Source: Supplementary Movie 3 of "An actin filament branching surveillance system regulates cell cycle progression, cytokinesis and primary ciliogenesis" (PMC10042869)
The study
The authors study OFD1, a ciliopathy-associated protein found at centrioles and centriolar satellites, in cultured human cells. They ask how it relates to the actin network around the centrosome and to cell division and cilia, using knockdown and actin drugs such as CK-666, an inhibitor of Arp2/3-mediated actin branching.

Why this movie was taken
It is one of a set of live recordings of OFD1 near the centrosome, made with and without CK-666. This one is a solvent control: living hTERT-RPE1 cells (non-transformed human line) carrying a Tet-inducible EGFP-OFD1, given 0.1 ng/mL doxycycline to switch on expression, plus DMSO, for 72 hours. Green is EGFP-OFD1; nothing else is labelled. Single panel, strongly magnified. White arrowheads were added by the authors to point out spots of interest. The printed clock runs from 0 to 90 sec over 181 frames. Scale bar 500 nm. The microscope used for this movie is not clearly stated.

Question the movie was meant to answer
How do the EGFP-OFD1 spots near the centrosome behave over time in control cells?

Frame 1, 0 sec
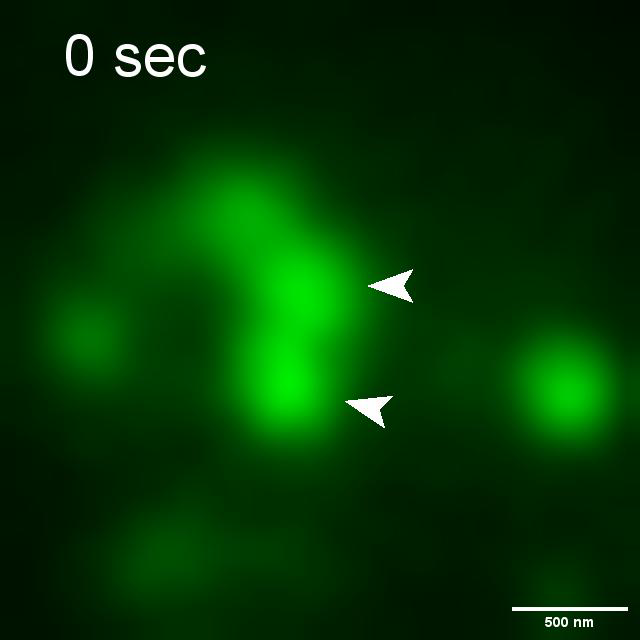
Each EGFP-OFD1 spot is a local pool of a protein that works in two places. From other work, OFD1 sits at the distal ends of centrioles, where it limits their length and supports the distal appendages needed for ciliogenesis. It also resides in centriolar satellites, the PCM1-based granules that cluster around the centrosome, travel partly along microtubules, and exchange proteins with it. Branched actin nucleated by Arp2/3 also surrounds the centrosome and could cage or tether these granules. This DMSO control, with Arp2/3 active, asks how far OFD1 spots move, meet and separate in about a minute and a half, as a baseline for CK-666.

At the start, OFD1 is concentrated in two arrowed foci about 0.4 µm apart, joined by continuous signal and extending into a dimmer arm, so the cluster forms a hook. A compact, separate focus lies roughly 1.2 µm away, with fainter ones around it, probably satellites at different depths or with less OFD1. The arrowed pair could be neighbouring satellites or include centriolar OFD1; without a centriole marker I can't tell. Their bridge may be shared material, or simply blur, since the gap is close to the resolution limit. One frame cannot show whether they are bound together.

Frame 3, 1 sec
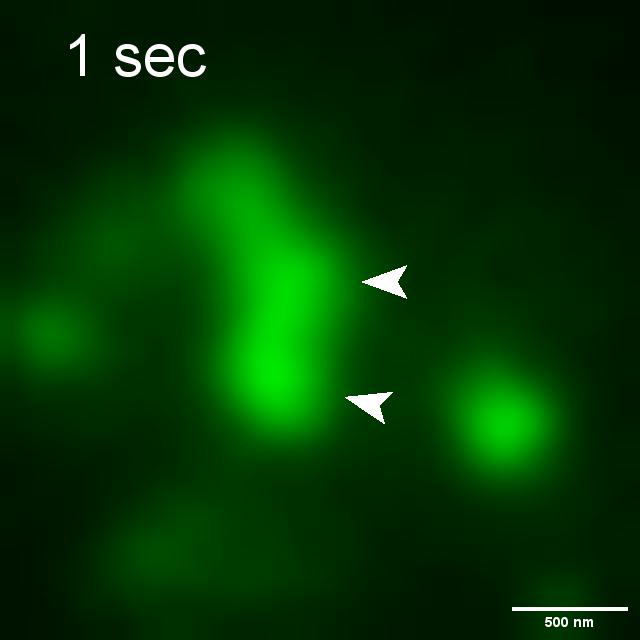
The OFD1 pools differ in mobility: the isolated focus is free to travel, while the arrowed pair stays held together. The isolated focus moves about 0.3 µm toward the pair, covering most of that in the first half second (roughly 0.5 µm/s) before slowing, and closes the gap from about 1.2 to 1.0 µm. That speed fits a short dynein-driven run on a microtubule, but a small granule could also diffuse this far, so one burst cannot decide. The faint focus on the far side of the cluster moves one way and then back while drifting outward, which looks more like unguided jiggling.

The two arrowed foci shift less than 0.1 µm, together, keeping their 0.4 µm spacing and joining signal, so they are probably tethered to each other or to a shared structure. The dimmer arm swings outward, straightening the hook, so the cluster is flexible. These differing motions rule out simple stage drift as the whole explanation.

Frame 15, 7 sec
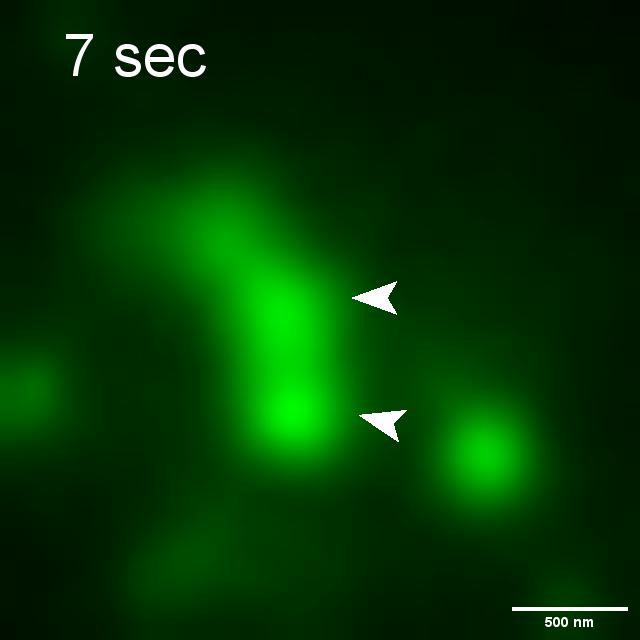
The arrowed OFD1 pair behaves as one tethered unit here, turning and moving without coming apart. Its axis swings by nearly 20°, mostly in the first second or so. From about 4 seconds both foci shift together by roughly 0.2 µm, yet their spacing stays about 0.45 µm and signal still joins them. Independent granules would probably have changed their separation, so a link or a common scaffold is likely, though nothing here says whether it is actin, microtubules or the centrosome itself.

The isolated focus makes no further fast run. It drifts about 0.15 µm in much the same direction as the pair, so much of this motion is probably shared, from movement of the surrounding cytoplasm, the cell or the stage. The gap still narrows, from about 1.0 to 0.85 µm, partly because the pair's nearer end swings toward it; they do not touch. The dimmer arm bends back into a hook, confirming flexibility. This weakens my earlier contrast between a mobile focus and a held pair.

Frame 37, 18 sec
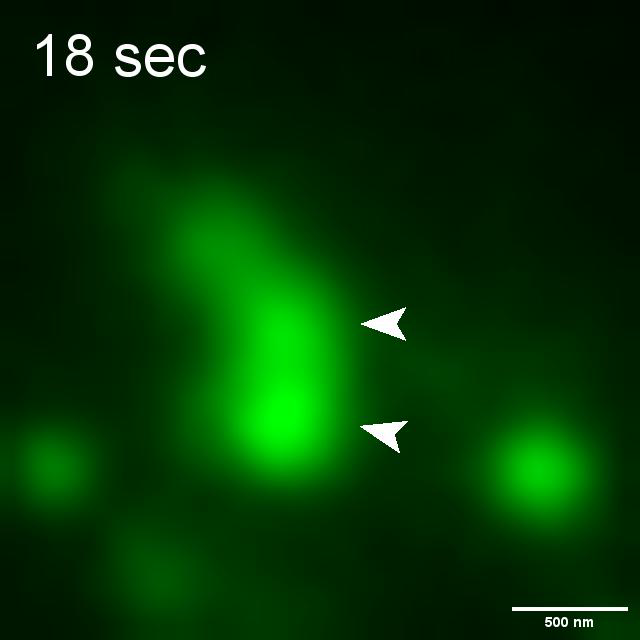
The isolated OFD1 focus parts from the arrowed pair, so its earlier approach was a reversible excursion, not the start of docking. It comes closest, about 0.8 µm, near 9 seconds, then retreats slowly, with a quicker step of roughly 0.15 µm after 16 seconds, leaving the gap near 1.1 µm. The pair hardly shifts during that step, so shared drift cannot explain it; this restores some of the mobility contrast I had weakened. Such a step could be a brief motor-driven move or diffusion within a loose cytoskeletal mesh. The dimmer focus on the other side goes back and forth before ending about 0.35 µm away, more like random motion.

The pair stays joined, but its foci close from about 0.45 to nearer 0.4 µm and become harder to separate, so the link is probably compliant, not rigid, unless the axis has tilted in depth. The lower focus also gains a faint shoulder by 18 seconds, possibly a neighbouring granule, but no fusion is shown.

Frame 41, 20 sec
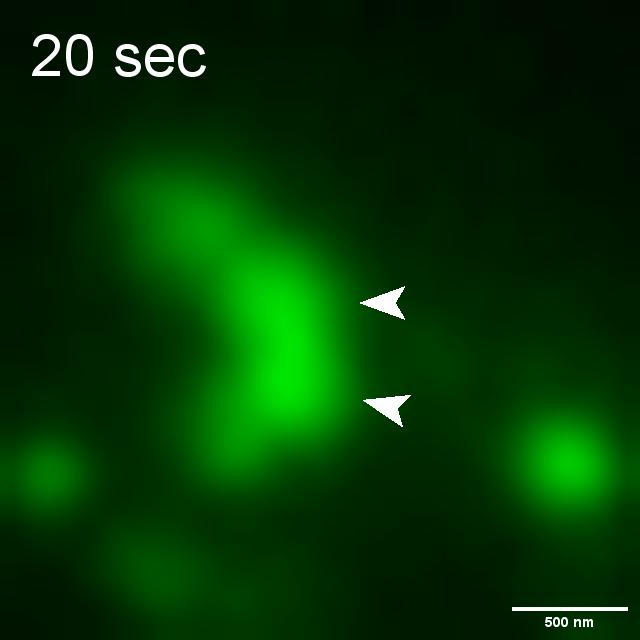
The lower arrowed OFD1 focus resolves into two pools, so it was probably a composite of closely packed granules rather than a single body. A lobe grows from its shoulder within half a second and extends over the next one to one and a half seconds. By 20 seconds its centre lies about 0.35 to 0.4 µm from the remaining focus, still joined by signal. The arrowed focus dims as the lobe emerges while the isolated focus stays about as bright, which fits overlapping material moving apart better than bleaching. True fission, or rotation of a granule previously hidden in depth, remains possible.

The arrowed pair and the dimmer arm shift away from the lobe, bending the cluster into a shallow C, as if it were pulled at both ends or relaxing; no force is shown. The pair itself stays joined, about 0.4 µm apart. The isolated focus steps another 0.1 µm away, widening the gap to about 1.25 µm and continuing its retreat.

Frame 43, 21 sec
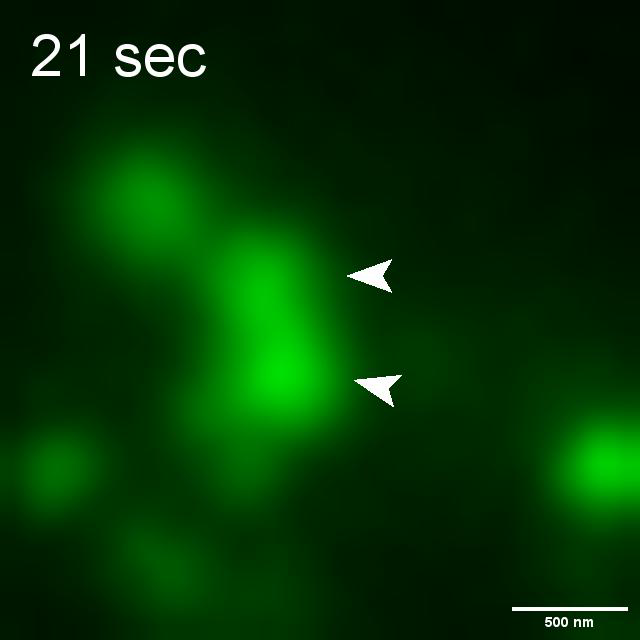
The EGFP-OFD1 cluster loosens at both ends. The arm draws away from the upper arrowed focus over both half-second steps and rounds into a distinct focus. Its distance from that focus grows from about 0.5 to 0.6 µm and the signal between them weakens but persists, so a remaining tether is possible. The arm was therefore probably a neighbouring granule, not an extension of the pair. The arrowed foci stay joined, about 0.4 µm apart.

The side lobe dims by roughly a third within a second, but it does not disappear: it moves a little further out, to about 0.45 µm from the lower focus, still joined by faint signal. A weak granule coming away while tilting out of focus would look like this, and so would a lobe losing OFD1. The lower focus does not brighten, so the lobe has not simply returned to it. This supports the two-pool reading, although fission is still not separable from two granules that had overlapped.

The isolated focus continues its retreat in two similar steps, about 0.17 µm in one second, widening the gap to more than 1.4 µm. The arm and isolated focus move in opposite directions, which drift alone cannot produce; separate motor pulls, diffusion or relaxing tethers could.

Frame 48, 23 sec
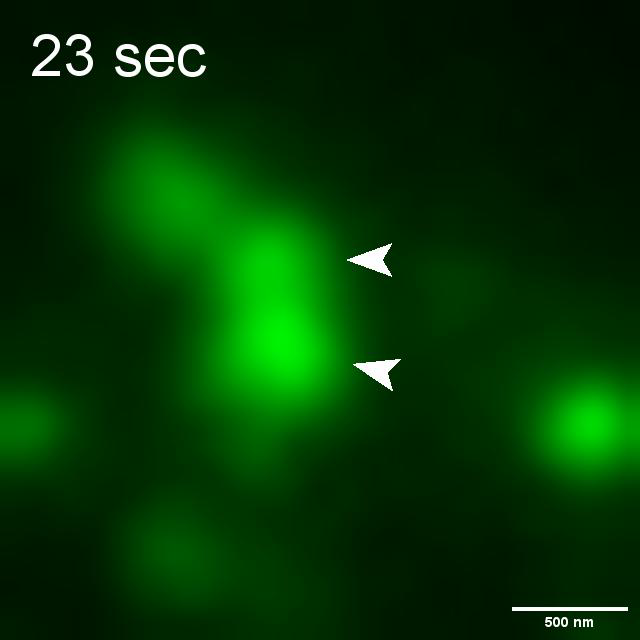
The OFD1 cluster stops loosening at its arm end and draws together again, so that separation was reversible. The arm granule stays about 0.6 µm from the upper arrowed focus until the last half second. It then moves back to about 0.5 µm, elongating toward that focus as the signal between them strengthens. A compliant tether could recoil this way, but random motion inside a small confined space would look the same. The arrowed pair stays joined, about 0.4 µm apart. At its other end the former side lobe remains a weak granule 0.45 to 0.5 µm beyond the lower focus, only slightly dimmer than before. The lower focus brightens a little without that granule moving back into it, so a small focus change is the simpler explanation than recovered lobe material.

The isolated focus retreats to about 1.45 µm near 22 seconds, then steps back by roughly 0.15 µm in half a second and goes no further. That reversal argues against sustained outward transport and fits brief motor-driven steps or confined diffusion. Most OFD1 pools also shift the same way, so part of the motion is shared drift.

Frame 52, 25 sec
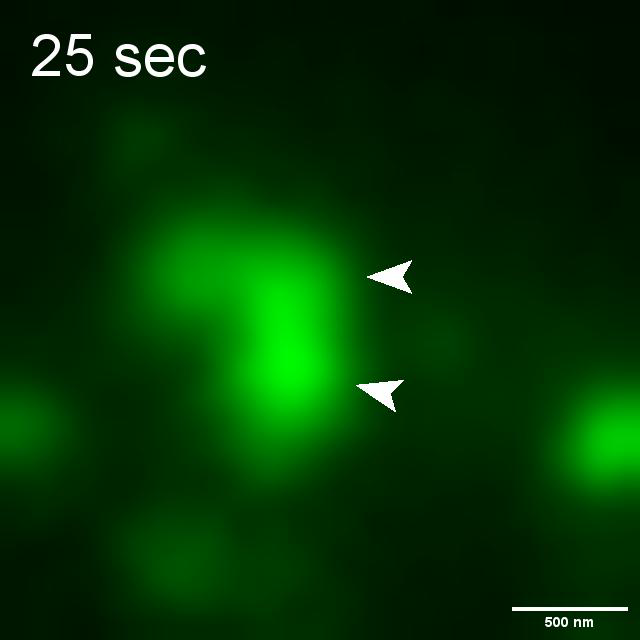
The arm granule swings round the arrowed OFD1 pair and re-forms the hook, so the cluster looks like linked granules that pivot on one another. Over about two seconds the arm moves roughly 0.35 µm, while the pair's upper focus shifts nearly 0.2 µm and its lower one about 0.1 µm, so the pair yields a little in the same general direction. The arm's distance from the upper focus falls from about 0.5 to 0.45 µm and the signal between them strengthens. The steady sweep fits a flexible tether, a slow pull, or diffusion confined around the pair. As the arm leaves, a faint focus remains at its former outer end, probably a dim granule it had hidden, though material left behind is possible.

Because the upper focus moves more than the lower, the arrowed foci draw closer, to about 0.35 µm, and the dip between them nearly disappears. This could be closer packing or tilt in depth; it is not evidence of fusion.

The isolated focus stays nearly still, then steps outward about 0.1 µm within half a second while the pair moves about half as far, so its motion remains intermittent and partly independent.

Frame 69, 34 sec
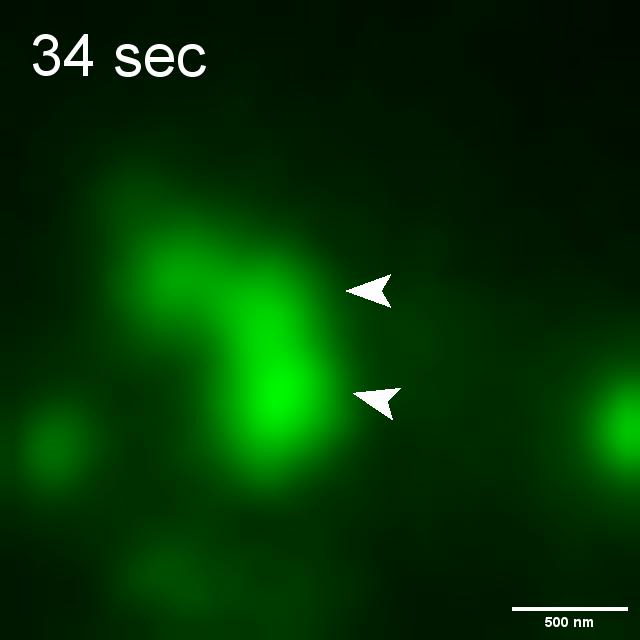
The dimmer OFD1 focus on the far side of the cluster makes a visit without staying, so proximity alone does not capture it. From about 1 µm off at 25 seconds it closes to between 0.55 and 0.6 µm of the arm by 31 to 32 seconds, covering about 0.3 µm in its fastest half second. It starts back almost as quickly, about 0.2 µm in half a second, and by 34 seconds is about 0.9 µm away. Near 0.6 µm/s, such steps would suit short opposing motor runs (in RPE1 cells directed satellites reach instant speeds above 0.5 µm/s, although most satellites move diffusively; PMC6776500), but a single fast step in loosely meshed cytoplasm could also be diffusion. Direct contact or exchange of protein is not shown.

The cluster itself persists. The arm granule first swings in beside the pair, then back outward by 30 seconds, always joined to it, which supports a flexible link. The arrowed foci stay about 0.4 µm apart and joined, while their axis tilts. The isolated focus moves out, back and out again within about 0.2 µm, and the gap varies between about 1.4 and 1.55 µm. That favours confined motion so far, although it ends at the outer limit of this range, partly cut off by the edge of the field.

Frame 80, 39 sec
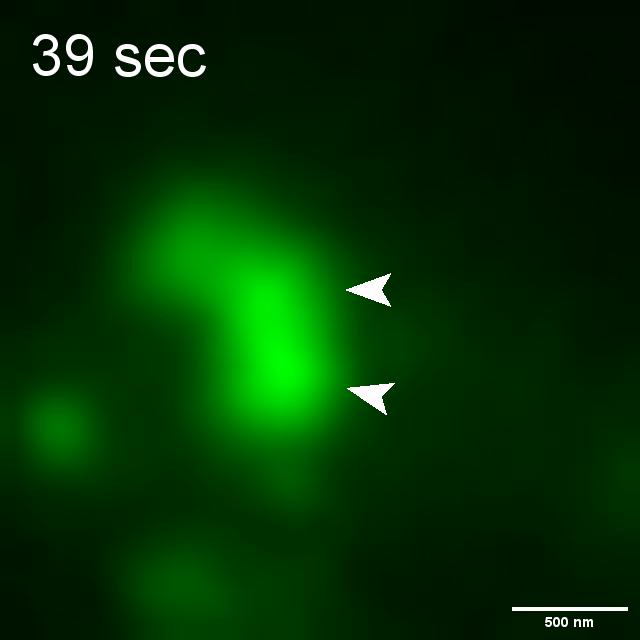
The isolated OFD1 focus resumes its retreat and leaves the cluster's neighbourhood, so my preference for confined motion was premature. It hovers until about 35 seconds, then moves outward and sideways out of view, with only a faint rim left by 39 seconds and a gap of at least 1.6 µm. The other pools do not travel with it, so shared drift is not the cause. Its signal is cut off by the edge of the field, so the loss is mainly departure, not protein dispersal. Intermittent motor transport is plausible, but diffusion could do the same.

The cluster stays together. The arrowed foci remain joined, and late in the interval the lower one shifts about 0.1 µm toward the upper, narrowing their spacing from about 0.4 to 0.35 µm as the upper brightens, perhaps from closer packing or tilt. A dim tail emerges beyond the lower focus from 36 seconds and persists, probably a weak granule uncovered again, though shedding is possible. The far-side focus darts outward about 0.2 µm and returns.

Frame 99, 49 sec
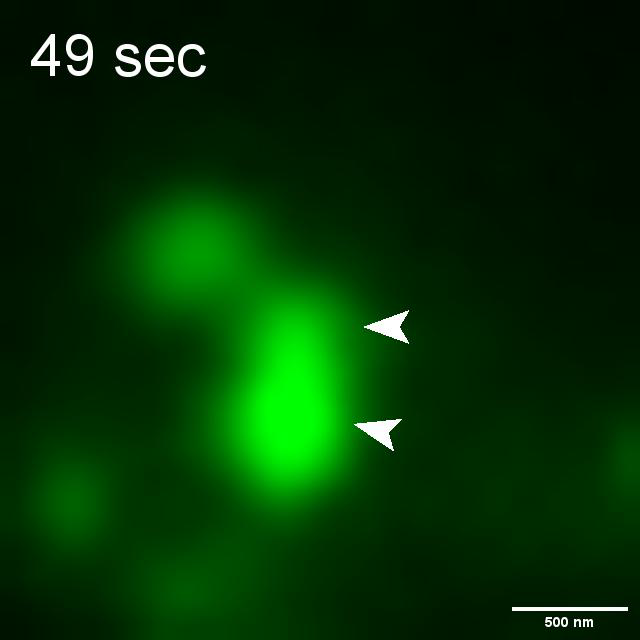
The tether between the arm granule and the arrowed OFD1 pair is looser than the link within the pair. For about eight seconds the hook only flexes. Then, in the last one to two seconds, both arrowed foci shift together by roughly 0.15 µm while the arm barely moves. The arm rounds into a separate focus about 0.6 µm from the upper one, with weak signal between them. The pair stays joined, about 0.4 µm apart, supporting a common scaffold. Because the arm does not follow, whole-field drift cannot explain the move; a brief pull or a relaxing constraint could, but neither microtubules nor actin is visible. Earlier loosening reversed, so this need not be a permanent split.

The lower focus brightens and broadens as it moves over where the dim tail lay, while the total signal around the pair hardly changes. It is therefore probably overlapping that weak granule, although protein transfer between the two would look the same.

The far-side focus makes its own shift of about 0.2 µm between 44 and 46 seconds, before the pair moves. A faint rim is again visible where the isolated focus left, so that granule may be lingering nearby, though it could be another.

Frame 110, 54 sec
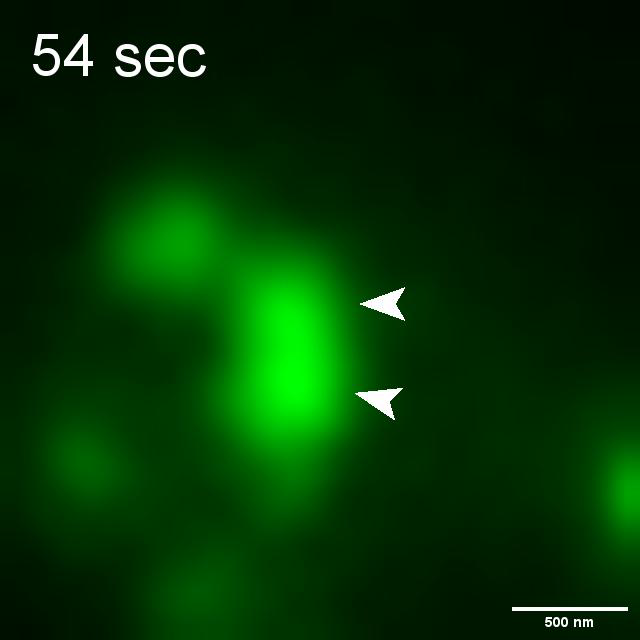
The arrowed OFD1 pair recoils as a unit, undoing much of its earlier shift, so that displacement was an excursion rather than a split. It holds until about 51 seconds, then moves back about 0.15 µm by 54 seconds, the lower focus slightly ahead, so the foci sit only a little closer (roughly 0.35 µm). As it leaves, the dim tail reappears beyond it. This supports the view that the brightening at 49 seconds came largely from overlap with that weak granule, not protein transfer.

The arm granule shifts outward only about 0.1 µm and stays 0.55 to 0.6 µm away, still linked by weak signal. A compliant tether or actin cage could restore the pair's position, but a random reversal looks the same. The dim focus below hardly moves, so drift alone is insufficient.

A bright focus re-enters from the edge in the last second, about 1.5 µm from the pair. This is probably the isolated granule, which would mean it lingered nearby; its identity across the gap is unproven.

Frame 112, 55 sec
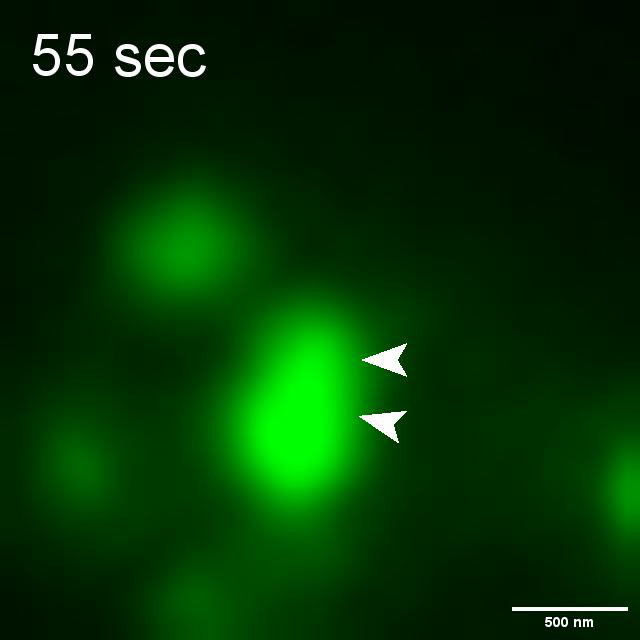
The arrowed OFD1 pair swings back away from the arm granule, so the recoil I read at 54 seconds was not a return to a stable position. It travels about 0.25 µm in one second, in two similar half-second steps, retracing the direction of the 49-second shift. The arm follows by less than 0.1 µm and the far-side focus stays almost still, so drift cannot explain it. The arm's distance from the upper focus widens to about 0.7 µm and the signal between them almost vanishes; any tether there must be long or weak. Repeated travel over the same short path would suit a loose cytoskeletal cage or alternating pulls.

The lower end leads slightly, so the pair does not crowd together: its outline lengthens a little and the foci remain roughly 0.35 to 0.4 µm apart, as far as saturation allows. As it moves over the dim tail, the lower focus brightens and broadens again, which fits overlap with that weak granule. Total signal around the pair also rises by nearly a tenth, which overlap alone would not add, so some material probably also comes into better focus. Nothing here yet points to fusion.

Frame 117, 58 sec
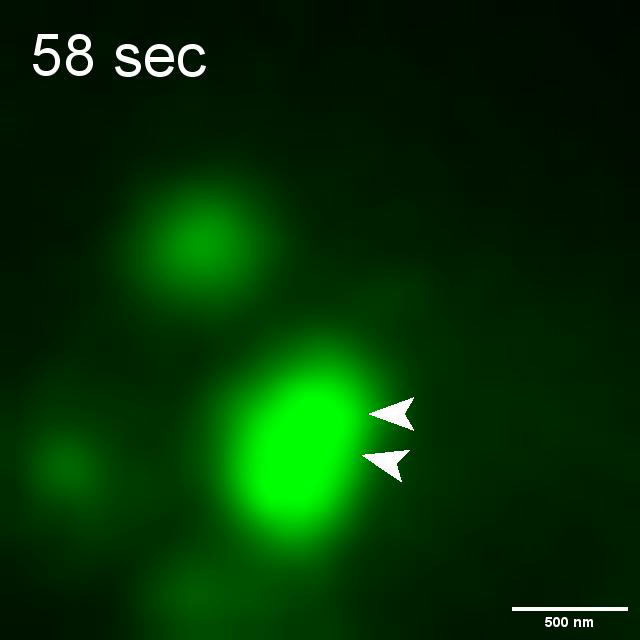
The arrowed OFD1 pair keeps moving away from the arm granule while becoming broader. Its lower end covers about 0.1 µm in the first half second and then nearly stops. The upper end follows more gradually, by nearly 0.2 µm in all, so the foci probably close slightly, from just under 0.4 to about 0.33 µm, and are no longer separable. Yet the body hardly shortens: the main change is that it widens, from about 0.40 to 0.46 µm, and tilts. One member halting while the other catches up fits a compliant link pulled at its leading end or meeting an obstacle. The widening is mostly to one side, probably from overlap with the weak granule, though better focus would also broaden a saturated outline. This does not show fusion or OFD1 accumulation.

The arm and far-side granules shift less than 0.1 µm, ruling out drift, and the arm's gap from the upper focus widens to about 0.85 µm with almost no joining signal. The pair has now gone past its earlier turning points, so my fixed short-path cage must be larger, movable or absent.

The probable isolated granule stays at the edge until 56 seconds, then vanishes within half a second, leaving the field or moving in depth.

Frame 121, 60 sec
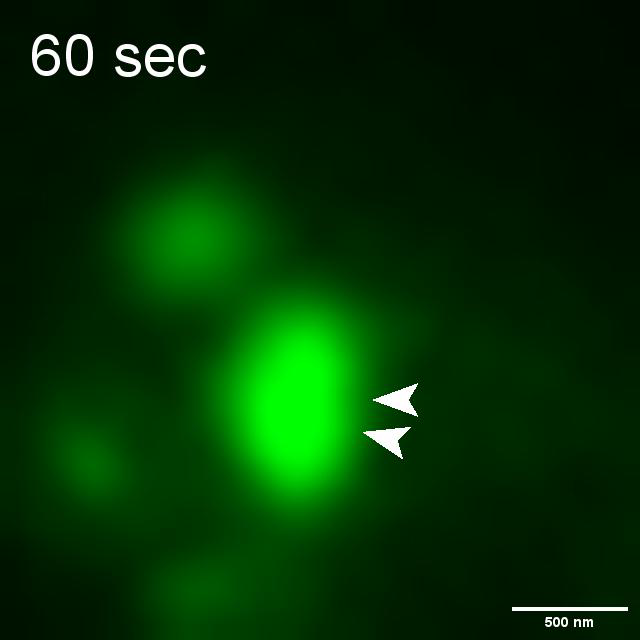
The arrowed OFD1 pair reverses again and moves back toward the arm granule, so its overshoot at 58 seconds was another excursion, not an escape. It travels about 0.2 µm over two seconds, fastest in the first second and then slowing. Its axis also swings nearly upright, with both foci still inseparable within one saturated body. Turning and returning as a unit supports a lasting association, whether by direct linkage or a shared scaffold.

The gradual, slowing return would suit recoil of a stretched tether or surrounding mesh, but diffusion in a confined space could produce it too. The arm shifts less than 0.1 µm, so the gap from the upper focus narrows to about 0.7 µm almost entirely because the pair moves. Little joining signal returns, leaving a tether to the arm unproven. The far-side focus drifts inward about 0.1 µm, mostly in the last second.

The saturated core narrows as the pair leaves. That could reflect less overlap with the weak granule, although tilt or focus may contribute and the tail does not clearly reappear.

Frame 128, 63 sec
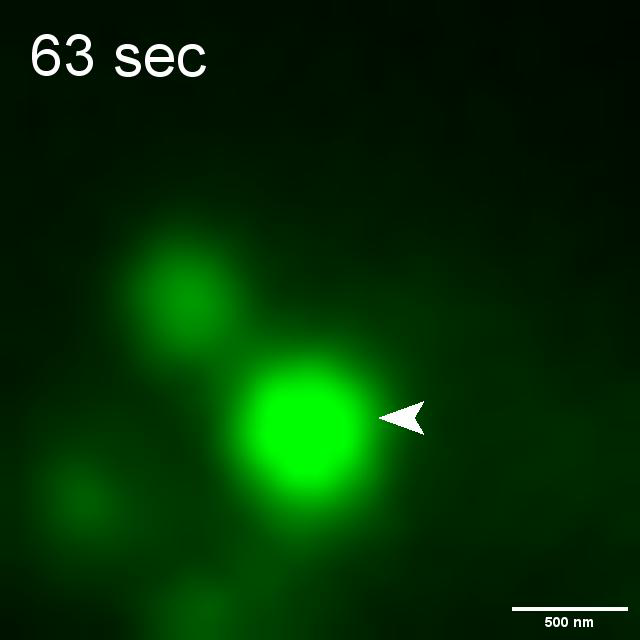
The two arrowed OFD1 pools come together into one round body, the strongest candidate so far for granules coalescing. The pair is still elongated at 61 seconds, about 0.6 µm long, then compacts sharply by 62 seconds: its upper end draws down nearly 0.2 µm while the lower end moves about 0.1 µm the same way. It briefly lies obliquely, then is nearly circular by 63 seconds, about 0.5 µm across, when the authors' two arrowheads become one. Judged from its unsaturated flanks, the round body holds about as much OFD1 signal as the elongated pair just before, so both pools are still in it. Rounding would suit soft, liquid-like satellites relaxing after contact; fusion and splitting between satellites, and with the centrosome, are reported in RPE1 cells (PMC6776500). Yet two linked granules turning end-on in depth would keep the same total, and the saturated core hides any remaining boundary. Renewed separation would favour overlap, although a fused granule could also split.

The arm granule holds until the last half second, then jumps about 0.2 µm, closing its gap from about 0.9 to 0.75 µm as faint joining signal returns. The merged body barely moves, so drift cannot explain this; a motor step, tether recoil or diffusion could. The far-side focus shifts more slowly, mostly the same way.

